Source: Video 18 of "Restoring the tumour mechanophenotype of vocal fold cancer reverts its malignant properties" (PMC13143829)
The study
The authors compare patient-derived vocal fold cancer cell lines from an early, mobile stage (T1, UT-SCC-11) and an advanced, immobile stage (T3, UT-SCC-103) with non-cancerous human keratinocytes (HaCaT). They test how cell-matrix and cell-cell adhesion and mechanical stimuli affect the cells' behaviour.

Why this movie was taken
It belongs to a set in which sparse cell clusters of each line are filmed live while adhesion receptors are blocked with antibodies. Here T3 (UT-SCC-103) cells grow on plastic coated with collagen I and fibronectin. The medium is supplemented with DECMA-1, an antibody used to block the cell-cell adhesion protein E-cadherin, at 17 h; the caption does not say clearly whether 17 h is counted from the start of the film. The images are greyscale, transmitted light, with no fluorescent marker. Single panel, Incucyte S3, ×20, one image every 60 min for 23 h; each image is repeated over many video frames. No clock or scale bar is visible.

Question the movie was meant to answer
Does blocking E-cadherin change the shape, movement or grouping of T3 cells, and if so how?

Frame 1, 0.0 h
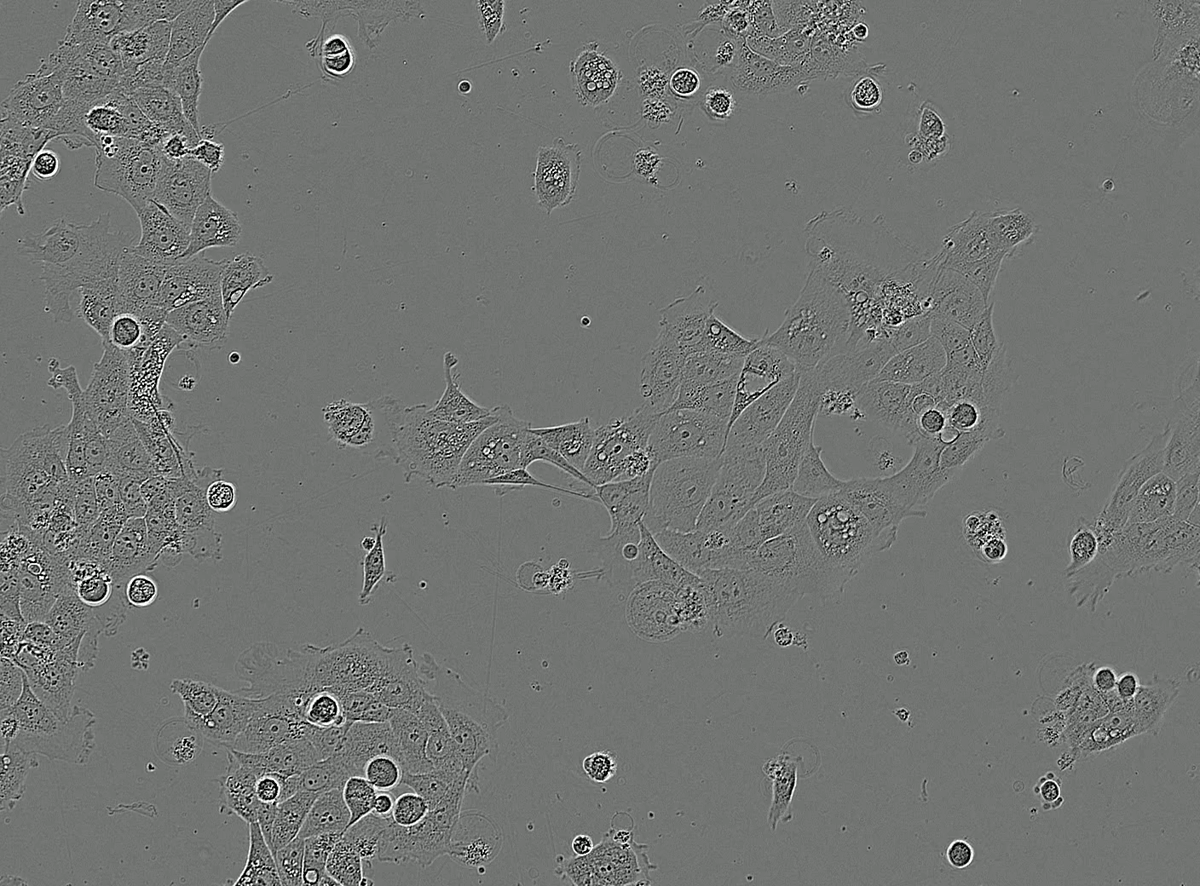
These T3 vocal fold carcinoma cells are held by two adhesion systems. Integrins grip the collagen I and fibronectin coating and support spreading, while E-cadherin on neighbouring cells pairs across the junction and, through catenins, couples their actin networks. In other epithelia this coupling lets cells share tension and move as a sheet. DECMA-1 binds the outer part of E-cadherin, also on intact human carcinoma cells (PMC6659799), and should weaken that link while leaving integrin adhesion intact. If E-cadherin is the main glue, islands should loosen and shed cells; other cadherins or desmosomes could keep them together.

At this point the cells are cohesive and well spread. Most sit in flat islands with closely apposed borders, and cells at the free edges extend broad, thin, ruffled lamellae onto the matrix. The central island encloses cell-free gaps, and a chain of stretched cells extends from it, suggesting that these contacts bear tension. A few cells are already solitary, some spindle-shaped, so isolation alone won't prove an antibody effect. Round, refractile cells on and beside the islands may be dividing, dying or poorly attached; one crossed by a straight band is probably in mitosis. Granular, blistered, sometimes vacuolated cells suggest stress or death. With antibody given at 17 h and 23 h of filming, this is probably the untreated baseline, though the caption doesn't say so.

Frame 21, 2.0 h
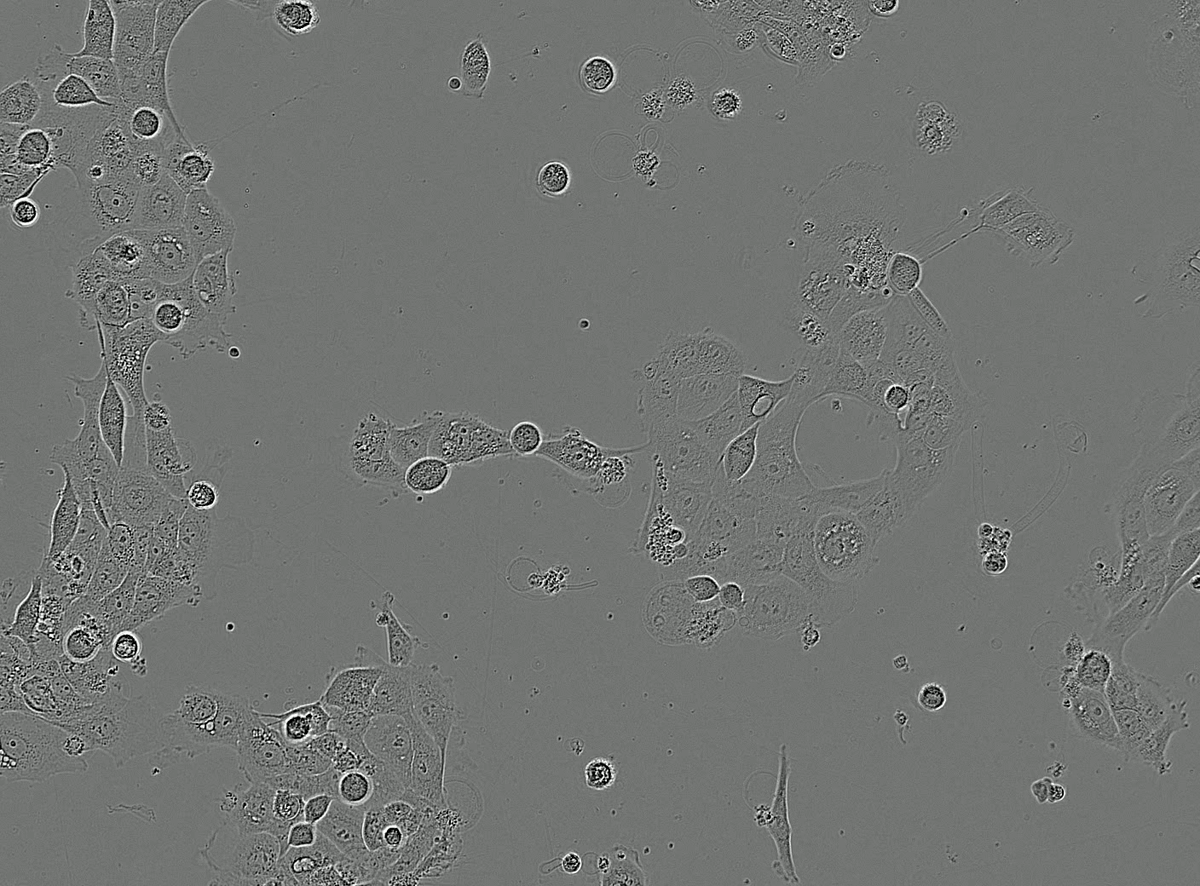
The T3 cells are rearranging their contacts faster than they are scattering, and traction along the matrix probably tests the weaker junctions. At the central island's outer tip, a small group has moved away by 2 h, leaving only thin tethers to a newly rounded cell. The side chain has rounded cells and now meets the island through a narrow process. If the antibody comes at 17 h as captioned, this is untreated behaviour: ordinary migration and mitotic rounding can part neighbours with E-cadherin unblocked.

Contacts also form: a formerly solitary cell has reached the lower island, and a lamella from the large sheet has advanced close to that island. Most borders hold, through E-cadherin and probably other cadherins or desmosomes. The island's smaller gap has shrunk, while its large gap stays smoothly rounded, consistent with tension along its rim. Two vacuolated loners have rounded up, and another has elongated.

The banded cell noted earlier hasn't separated into two visible daughters. Its band may have been a metaphase plate, with mitosis slow or failing, but hourly images can't tell.

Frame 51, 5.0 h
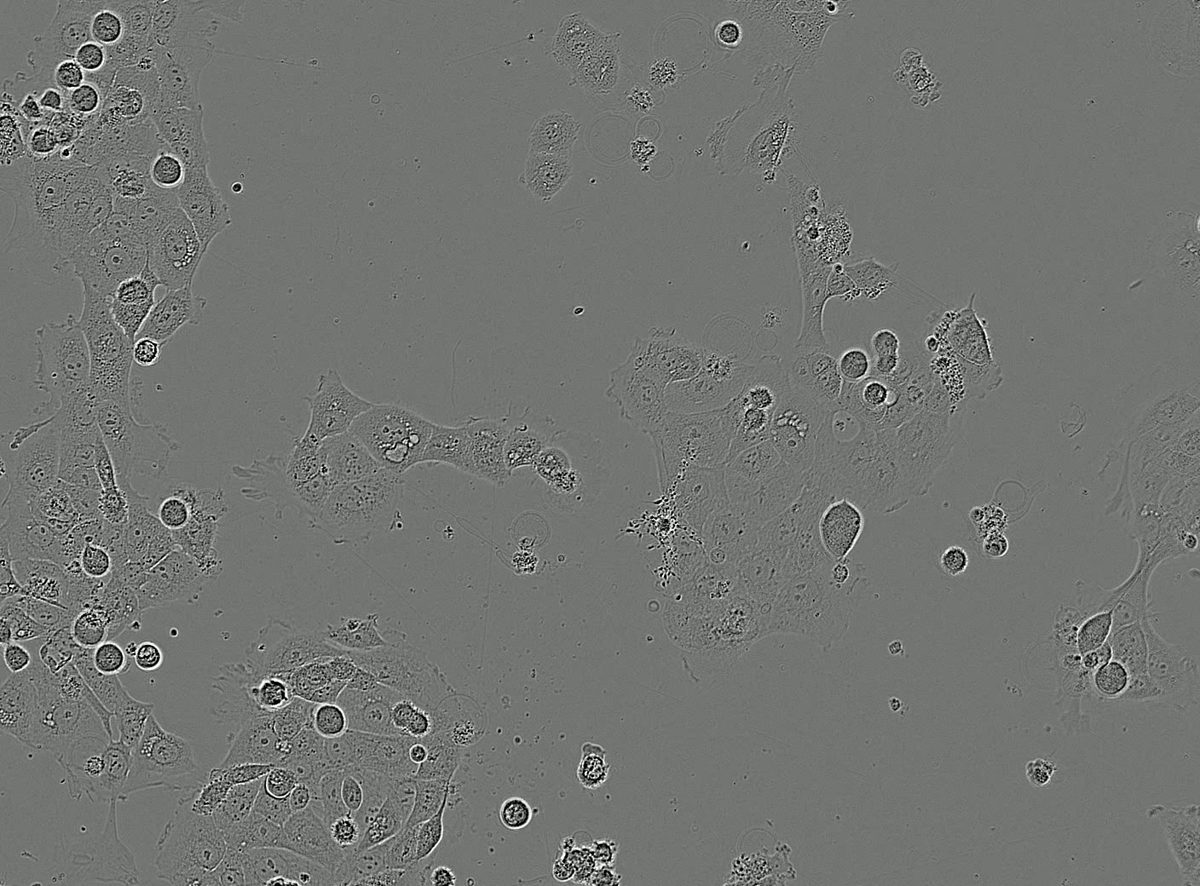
The T3 cells are repeatedly breaking and remaking contacts, so matrix traction pulls neighbours apart only briefly and doesn't produce one-way scattering. The side chain splits by 3 h into a compact cluster and a rounded remnant, then a spread chain re-forms by 4 h, now clear of the central island. The group that had left that island's tip also returns, contracting and then lying against its edge by 5 h. The island's large gap shrinks stepwise and is gone by 5 h, probably through lamella crawling, rim contraction or both. By contrast, the large sheet bridges to the lower island at 3–4 h, then pulls back, leaving at most a thin link.

Two rounded loners have divided; their daughters spread by 4 h and stay paired, so their earlier rounding was mitotic rather than detachment. A granular cell at the central island's border breaks up, probably dying, without the neighbouring cells separating. E-cadherin, probably still unblocked if the captioned 17 h is on this clock, could sustain this cohesion together with other cadherins and desmosomes.

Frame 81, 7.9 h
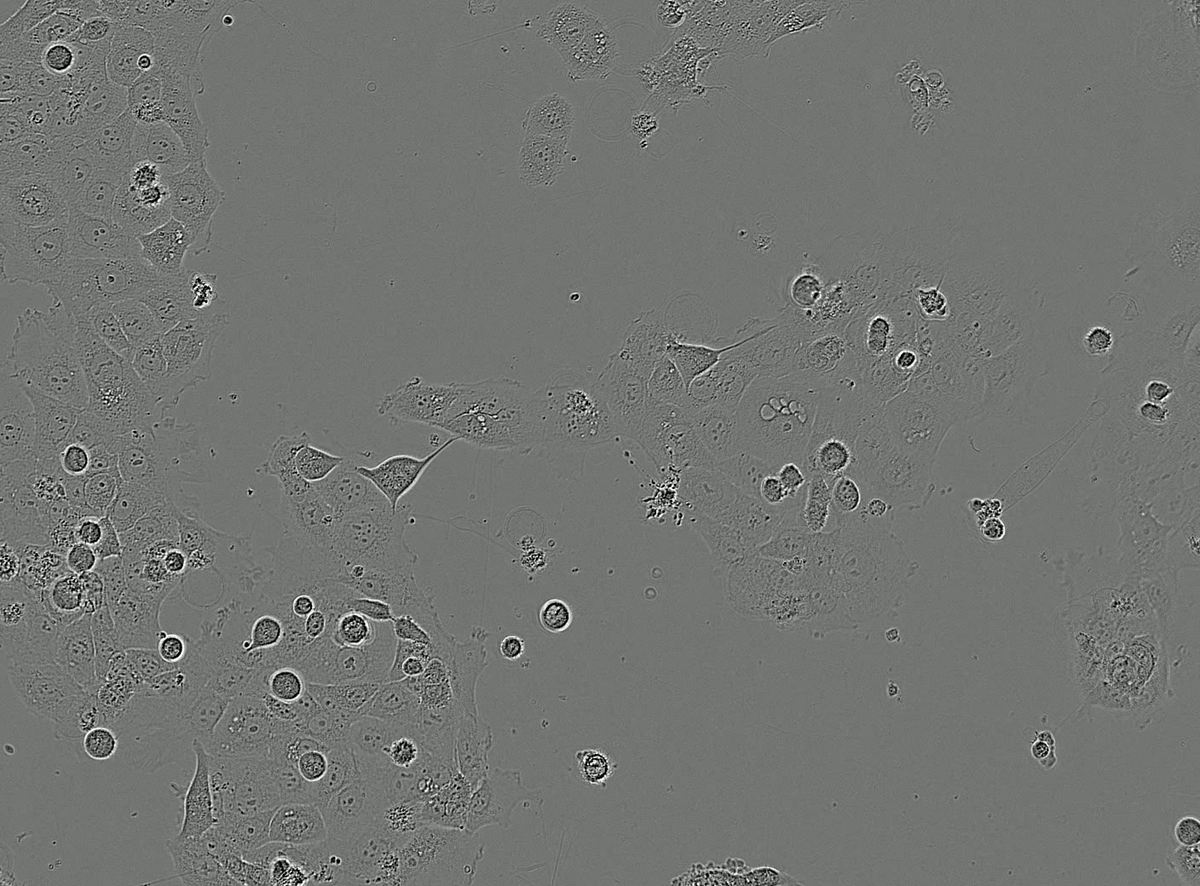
The T3 cells are consolidating rather than dispersing, still trading contacts as they go. The large sheet and the lower island push thin lamellae into the gap between them and are joined by 7.9 h, reversing the earlier pull-back; the small cluster also closes in on that island, its leading lamella now at the island's edge. On its other side, the cluster's chain stretches to the central island by 6.9 h, so forces could be passed across both groups. By 7.9 h the chain's far cells lie against the central island, while a cell at the cluster end has contracted into a sharp-cornered shape with a thin tether toward them. It may be entering mitosis, keeping retraction fibres and one contact as it rounds, or its junction may have yielded to ordinary traction.

The central island draws in its upper arm and spreads broad lamellae, suggesting that integrin-based protrusion is intact. Fewer rounded cells remain in the upper sheet, but hourly images can't separate division from respreading or loss. New contacts evidently still form, as expected of cells whose E-cadherin is probably not yet blocked.

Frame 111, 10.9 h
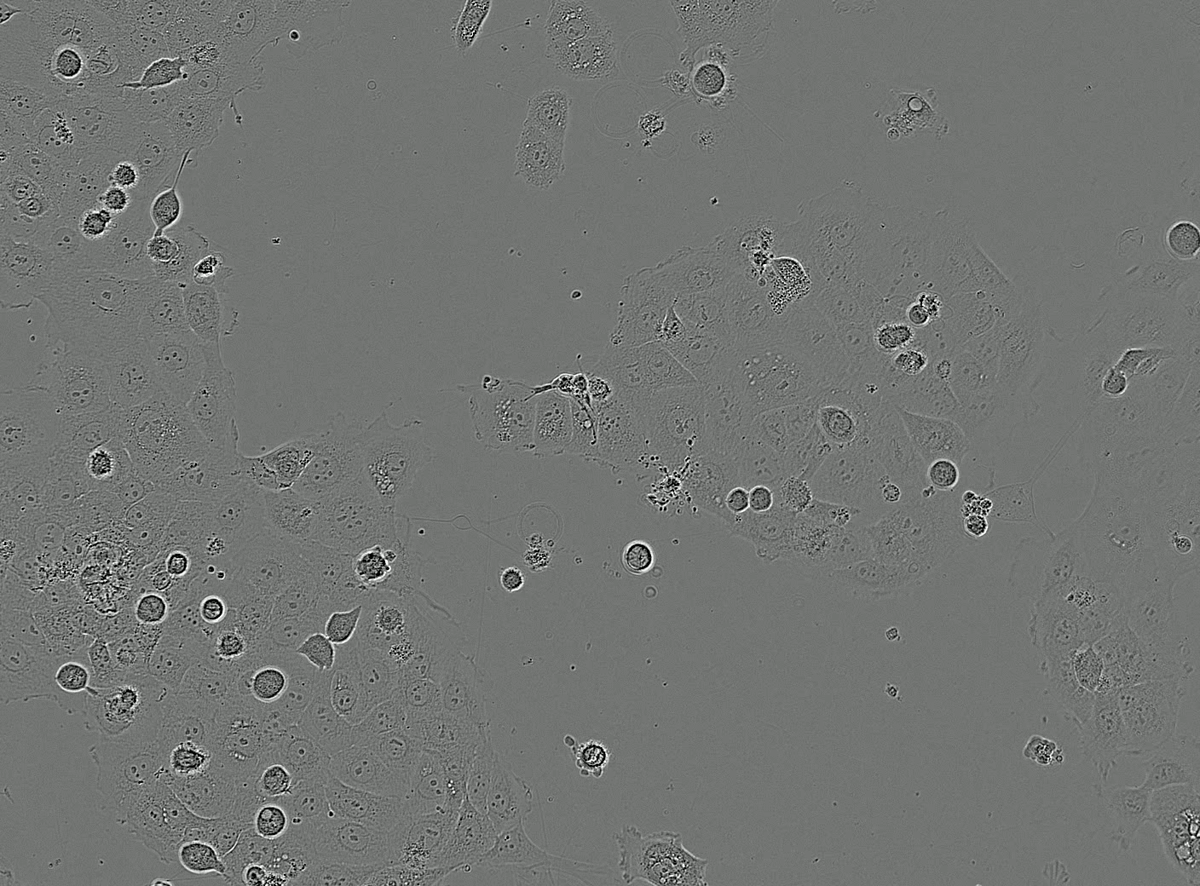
The T3 cells are merging into larger sheets while still dividing, so junctions withstand both matrix traction and repeated cell rounding. Lamellae close the remaining gap between the large sheet, lower island and small cluster, making them continuous by 10.9 h. T3 islands in a companion film also spread over their matrix during these hours, so growth of the sheets is probably the line's untreated habit. The chain compacts into the central island, and the cluster loses its link to it, leaving a gap at 10.9 h.

Shape changes near that break need care. The sharp-cornered cell was still tethered to the chain at 8.9 h, where two linked rounded bodies now lay, so its contraction was probably mitotic. A neighbour in the cluster rounds at 8.9 h, appears as two bridged daughters at 9.9 h, and respreads by 10.9 h without leaving the sheet.

In the central island, the vacuolated cell's large vacuoles shrink to small vesicles, suggesting that it recovers rather than dies. Dark fragments on the chain probably mark a dying cell, yet neighbours stay joined.

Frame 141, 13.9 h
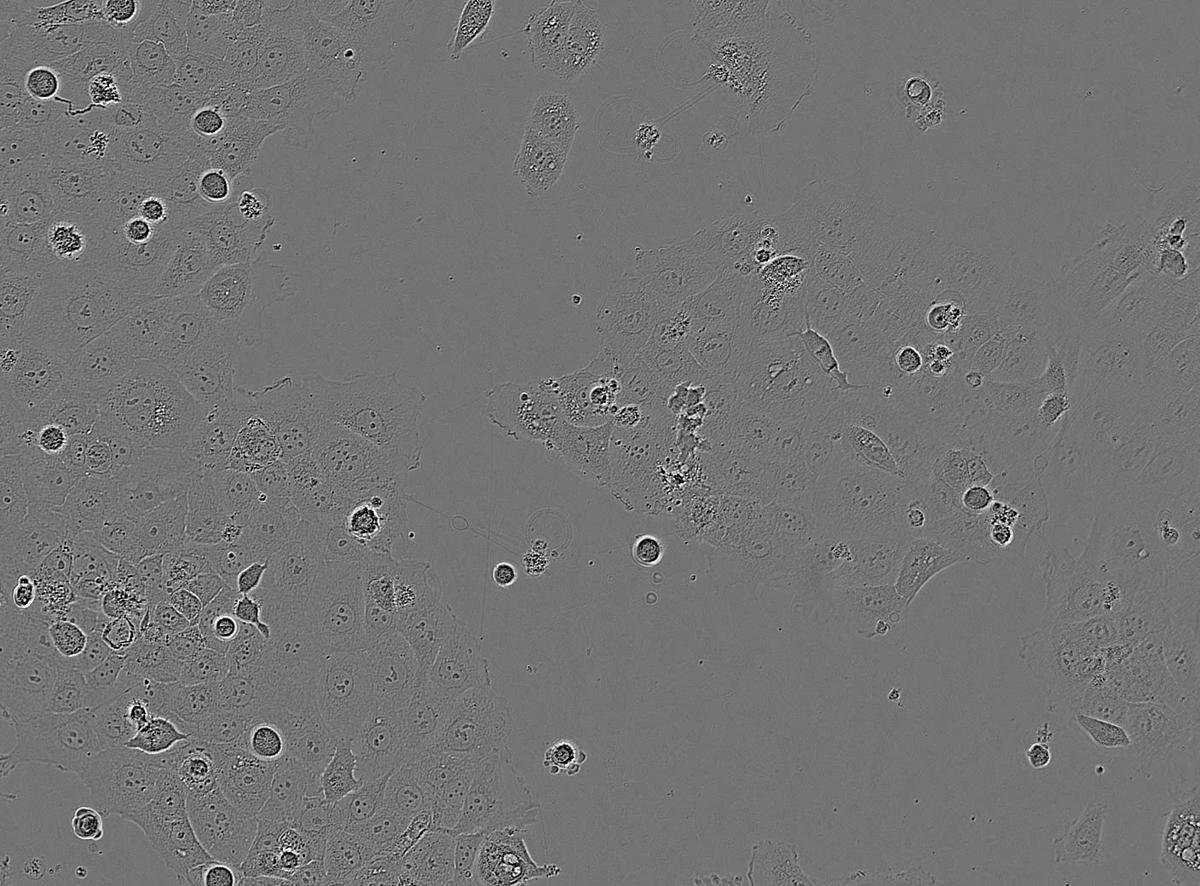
The T3 sheets keep growing and gathering in cells, so cell-cell adhesion and integrin traction still work together, probably without antibody. The clearest case is the solitary granular cell off the lower sheet: it crawls steadily toward the sheet, briefly rounding, and abuts its margin by 13.9 h. The upper sheet's edge also advances, and the central island now appears to touch the cells beyond its far side. E-cadherin, with other cadherins or desmosomes, may hold the new contacts.

Within the large sheet, cells contract to teardrop or angular shapes at 11.9 and 12.9 h, then each appears as a bridged pair an hour later. The pairs from 11.9 h have respread in place by 13.9 h, strengthening the mitotic reading of such contraction. It isn't always mitotic: an angular cell in the central island at 12.9 h is replaced by fragments, probably by apoptosis, while its neighbours remain joined. A few cells stay rounded throughout, perhaps delayed in mitosis or poorly attached.

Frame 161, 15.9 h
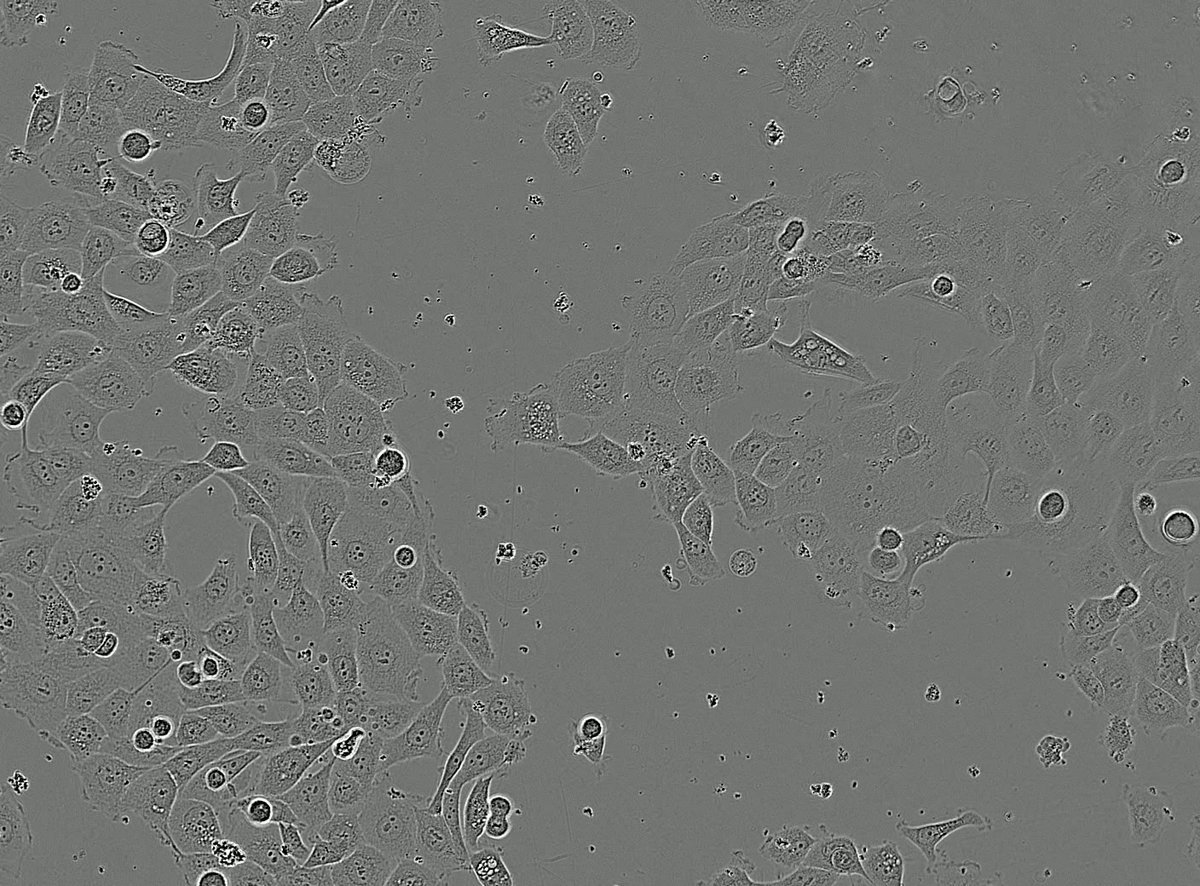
The T3 sheets abruptly lose continuity between 14.9 and 15.9 h, after little change in the preceding hour. Cells narrow and draw in their lamellae, and smooth-edged gaps open inside both the lower sheet and the central island. Stretched cells arc around these gaps, held by thin bridges, so actomyosin tension is probably pulling junctions apart. Many borders hold and most cells stay spread, so cohesion is only partly lost and integrin grip persists.

This is the film's 17th hourly image, which fits antibody addition at 17 h. Fine debris lands across the matrix at the same moment; it also appears when HaCaT and T1 cells receive DECMA-1, but not when T3 cells receive integrin antibodies, so it probably came with the DECMA-1 medium rather than from the cells. Yet those integrin-treated T3 cells also contract and open smooth-edged gaps at this image. Contraction and gaps alone therefore can't identify E-cadherin blockade; medium exchange, cooling or fluid shear may cause them. A focus change may sharpen the borders, but it can't create the gaps.

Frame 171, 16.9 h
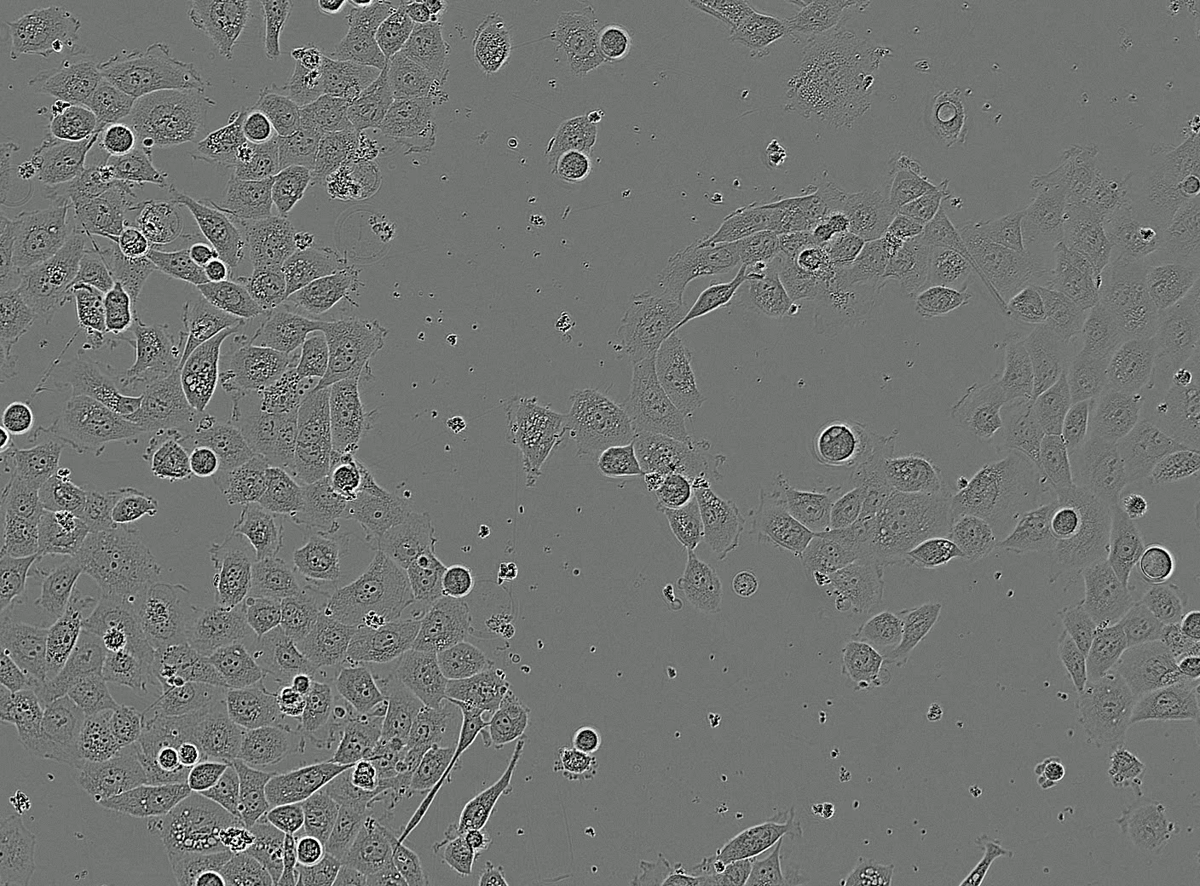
The T3 sheets keep coming apart instead of resealing, though a gap that lasts an hour doesn't by itself mark E-cadherin blockade: T3 cells given integrin antibodies in a companion film keep theirs too. In the lower sheet, the angular cell and thin strands that spanned the gaps no longer bridge them, and the openings merge into one larger space. The central island opens a wide gap between its upper arm and lower cells, and a small group below it becomes detached.

The cells' shapes are more telling. The smooth arcs around the gaps give way to irregular margins, where individual cells bulge outward or carry their own ruffles, whereas integrin-treated T3 cells stay closely bordered around smooth gaps. This suggests that tension once shared across junctions is now borne cell by cell, as expected if DECMA-1 uncouples E-cadherin from its partners. Most cells stay flat and spread, so integrin grip persists. Many still touch, and a few remain drawn into long tethers, so some adhesion survives, perhaps through desmosomes, other cadherins or unblocked E-cadherin.

